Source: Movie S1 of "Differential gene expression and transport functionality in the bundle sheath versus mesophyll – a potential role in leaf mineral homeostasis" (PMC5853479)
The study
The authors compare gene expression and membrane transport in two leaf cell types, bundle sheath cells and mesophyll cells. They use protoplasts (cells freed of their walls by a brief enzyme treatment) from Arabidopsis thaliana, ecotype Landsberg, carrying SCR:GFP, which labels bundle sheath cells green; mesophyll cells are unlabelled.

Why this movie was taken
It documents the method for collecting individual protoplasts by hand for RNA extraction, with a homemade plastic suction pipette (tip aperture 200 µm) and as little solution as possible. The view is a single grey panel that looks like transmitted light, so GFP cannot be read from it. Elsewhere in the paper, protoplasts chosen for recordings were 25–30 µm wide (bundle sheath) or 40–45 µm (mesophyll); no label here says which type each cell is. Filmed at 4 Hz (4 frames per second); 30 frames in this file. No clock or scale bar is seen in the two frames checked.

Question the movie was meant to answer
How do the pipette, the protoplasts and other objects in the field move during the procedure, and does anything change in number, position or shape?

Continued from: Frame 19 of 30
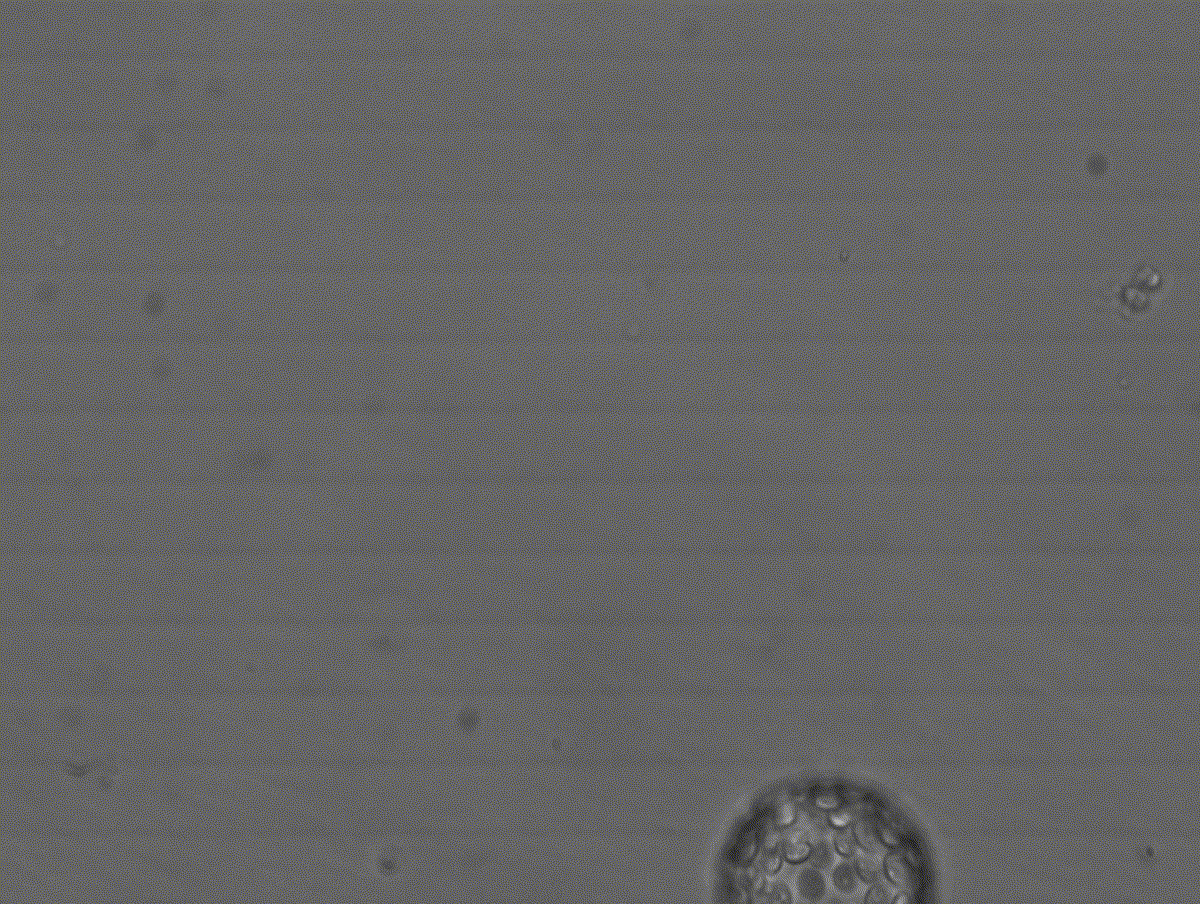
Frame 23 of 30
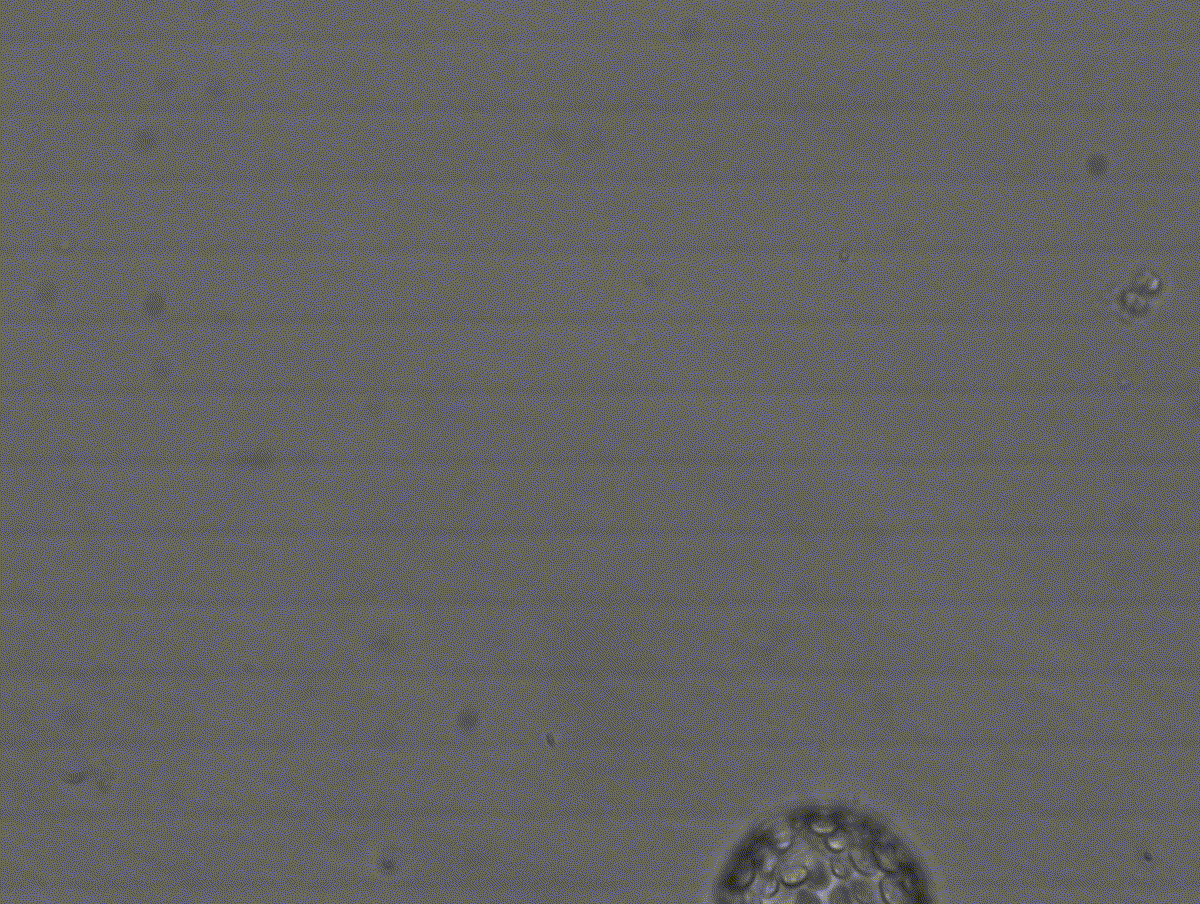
The flow that carried the remaining large protoplast is dying away, and the cell is coming almost to rest. It moves only about 12% of its diameter further past the field edge, roughly half of that in the first quarter second and very little in the last. A cell this small has negligible inertia and cannot coast, so its gradual slowing probably follows decaying bath flow after suction or pipette withdrawal. Growing contact with the dish could add drag.

The same lens-shaped chloroplasts travel with the outline and nearly keep their arrangement, so the cell mainly slides, with little rolling and no evident streaming. This fits my view that the earlier rapid rearrangements came from rolling or a focus change rather than chloroplast movement inside the cell.

The debris cluster hardly moves, while small loose particles shift slightly in mixed directions, consistent with Brownian motion plus weak residual flow. The visible part of the cell stays smooth and curved, with no shed chloroplasts, so its membrane appears to have withstood the disturbance. The pipette does not return, and no further capture is seen.

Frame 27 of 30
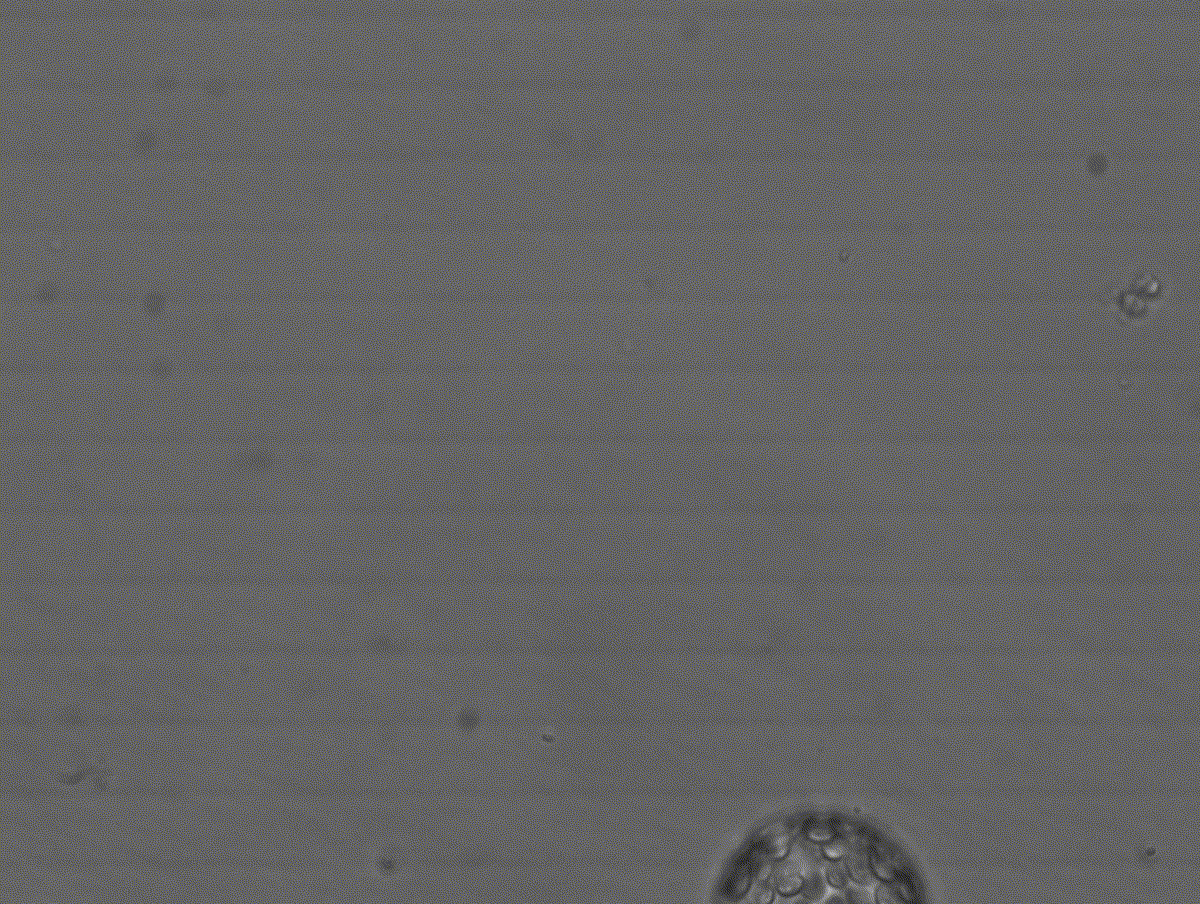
The remaining protoplast keeps creeping slowly. It moves about 4% of its diameter further past the field edge in one second, compared with 12% over the previous interval, so the surge has died away. The creep has levelled off, though: its average is nearly the pace reached at the end of the previous interval and keeps the same direction, which fits a faint, steady drift of the bath better than a cell coming to rest. Adhesion to the dish is not shown.

The chloroplasts beneath its rim travel with the outline and keep their arrangement, with no clear rolling. Their stability says little about the cell's activity, because chloroplasts in other leaf cells usually relocate over minutes. The visible membrane stays smooth and its curvature is unchanged, so the cell shows no rupture or rapid osmotic change, though a slow volume change could not appear in this time.

The debris cluster stays put, while a loose elongated particle changes its apparent orientation and others jitter in different directions. Brownian motion probably dominates at their size, and matters far less for the much larger cell. With no pipette in view, no further collection is under way here.

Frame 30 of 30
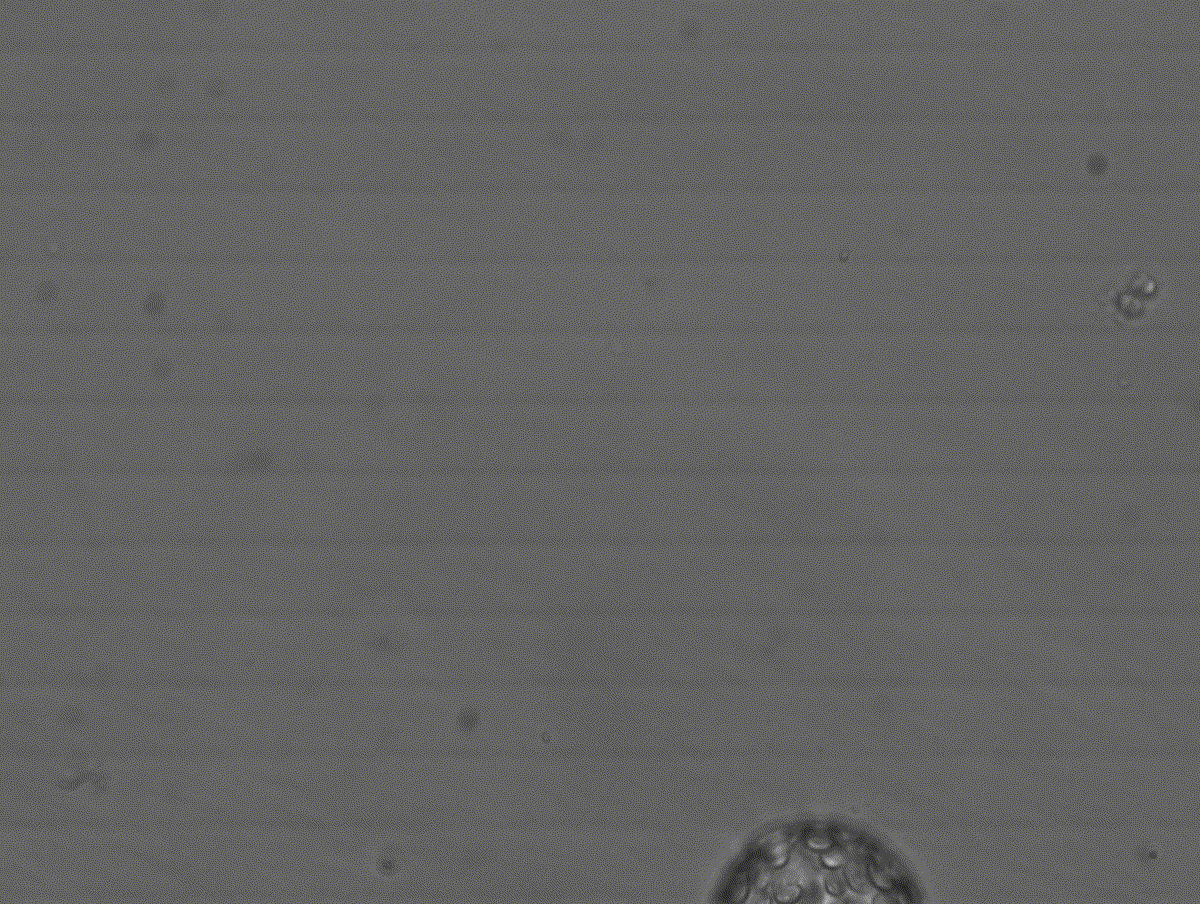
The remaining protoplast still creeps, by about 3–4% of its diameter over three-quarters of a second, no slower than in the previous interval. Faint bath drift therefore persists, and the cell is not firmly stuck to the dish. Its chloroplasts move with the outline and keep their arrangement, with no visible rolling, swelling or rupture. The debris cluster barely shifts, while a tiny loose particle drifts sideways and others change orientation, consistent with Brownian motion plus weak flow.

The movie ends without showing a cell inside the pipette: the smaller protoplast was drawn out of view, and the one left is probably, but not certainly, its original neighbour. If this cell is 40–45 µm wide, the stated 200 µm aperture would be more than four cell diameters across. Such an opening would draw fluid from a broad region, which could explain why the neighbour was pulled too. Collecting one cell type therefore probably depends on sparse cells and brief suction; neither cell's type nor RNA purity can be judged here.

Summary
Without walls, leaf protoplasts are held together by the plasma membrane and their volume is set by osmotic balance. They have no means of swimming, so fluid moves them. From 0 to 2 s (frames 1–9), two round cells drifted slightly beside an almost stationary pipette; at about 2 s the smaller cell and a fragment near the pipette turned toward it, probably as suction began. By 3 s (frame 13), suction was drawing in the smaller cell, which probably rolled as its chloroplast pattern changed. By 3.5 s (frame 15), it had crossed the pipette's shadow and left view. The larger neighbour reversed its drift, rolled and sped up along the pipette's flank until 4 s (frame 17), when the pipette itself was nudged.

At 4.25 s (frame 18), the pipette was gone, cells had jumped, and a second large protoplast appeared briefly; time may be missing here. The flow then reversed and carried a large cell, probably the original neighbour, back to the field edge near where it began. It slowed by 5.5 s (frame 23), then crept steadily until 7.25 s (frame 30). No cell visibly burst.

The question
The movie answers this partly. The pipette is almost still through frame 16, shifts slightly in frame 17 and is absent from frame 18. The smaller cell moves to its flank and vanishes (frames 13–15), the larger follows (frames 11–17), and loose debris usually moves less and unevenly. Slow drift away from the pipette's position occurs both before suction and after the pipette has gone, so the early drift need not be outflow from it. Blurred specks stay fixed, perhaps because they lie in the optics.

Visible protoplasts go from two to one by frame 15, briefly to two in frame 18, and back to one in frame 19. Outlines stay round; chloroplast patterns change mainly when cells move fast. Entry into the pipette is never shown, identity across frames 17–19 is uncertain, and neither cell type nor RNA purity can be read.

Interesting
Chloroplasts shift together, by nearly half of each advance, when the larger cell rolls (frames 13–16), and neighbours keep their spacing when it slides. The cell cortex may hold them in place: in Arabidopsis leaf cells, actin filaments attach chloroplasts to the plasma membrane [PMC4911103]. I am fairly sure of the rolling, but not of anchoring. Compare controlled shear with and without latrunculin, tracking chloroplasts and a membrane-bound bead.

The smaller cell shows a chloroplast ring around a clear centre (frame 1), while the larger carries many chloroplasts across its face. This could reflect cell type, but the smaller cell shows chloroplasts across its face once it turns (frame 12), so orientation or focal plane may explain it; confidence is low. Optical sections of GFP-positive and GFP-negative protoplasts, counting chloroplasts per membrane area, would test it.

The loose cluster (whole from frame 15) contains rounded bodies roughly the size of the chloroplasts. They may come from a cell broken before filming, so suction could add foreign organelle RNA to a sample. Confidence is low to moderate. Check chlorophyll fluorescence, and sequence cell-free bath fluid collected with the same pipette.

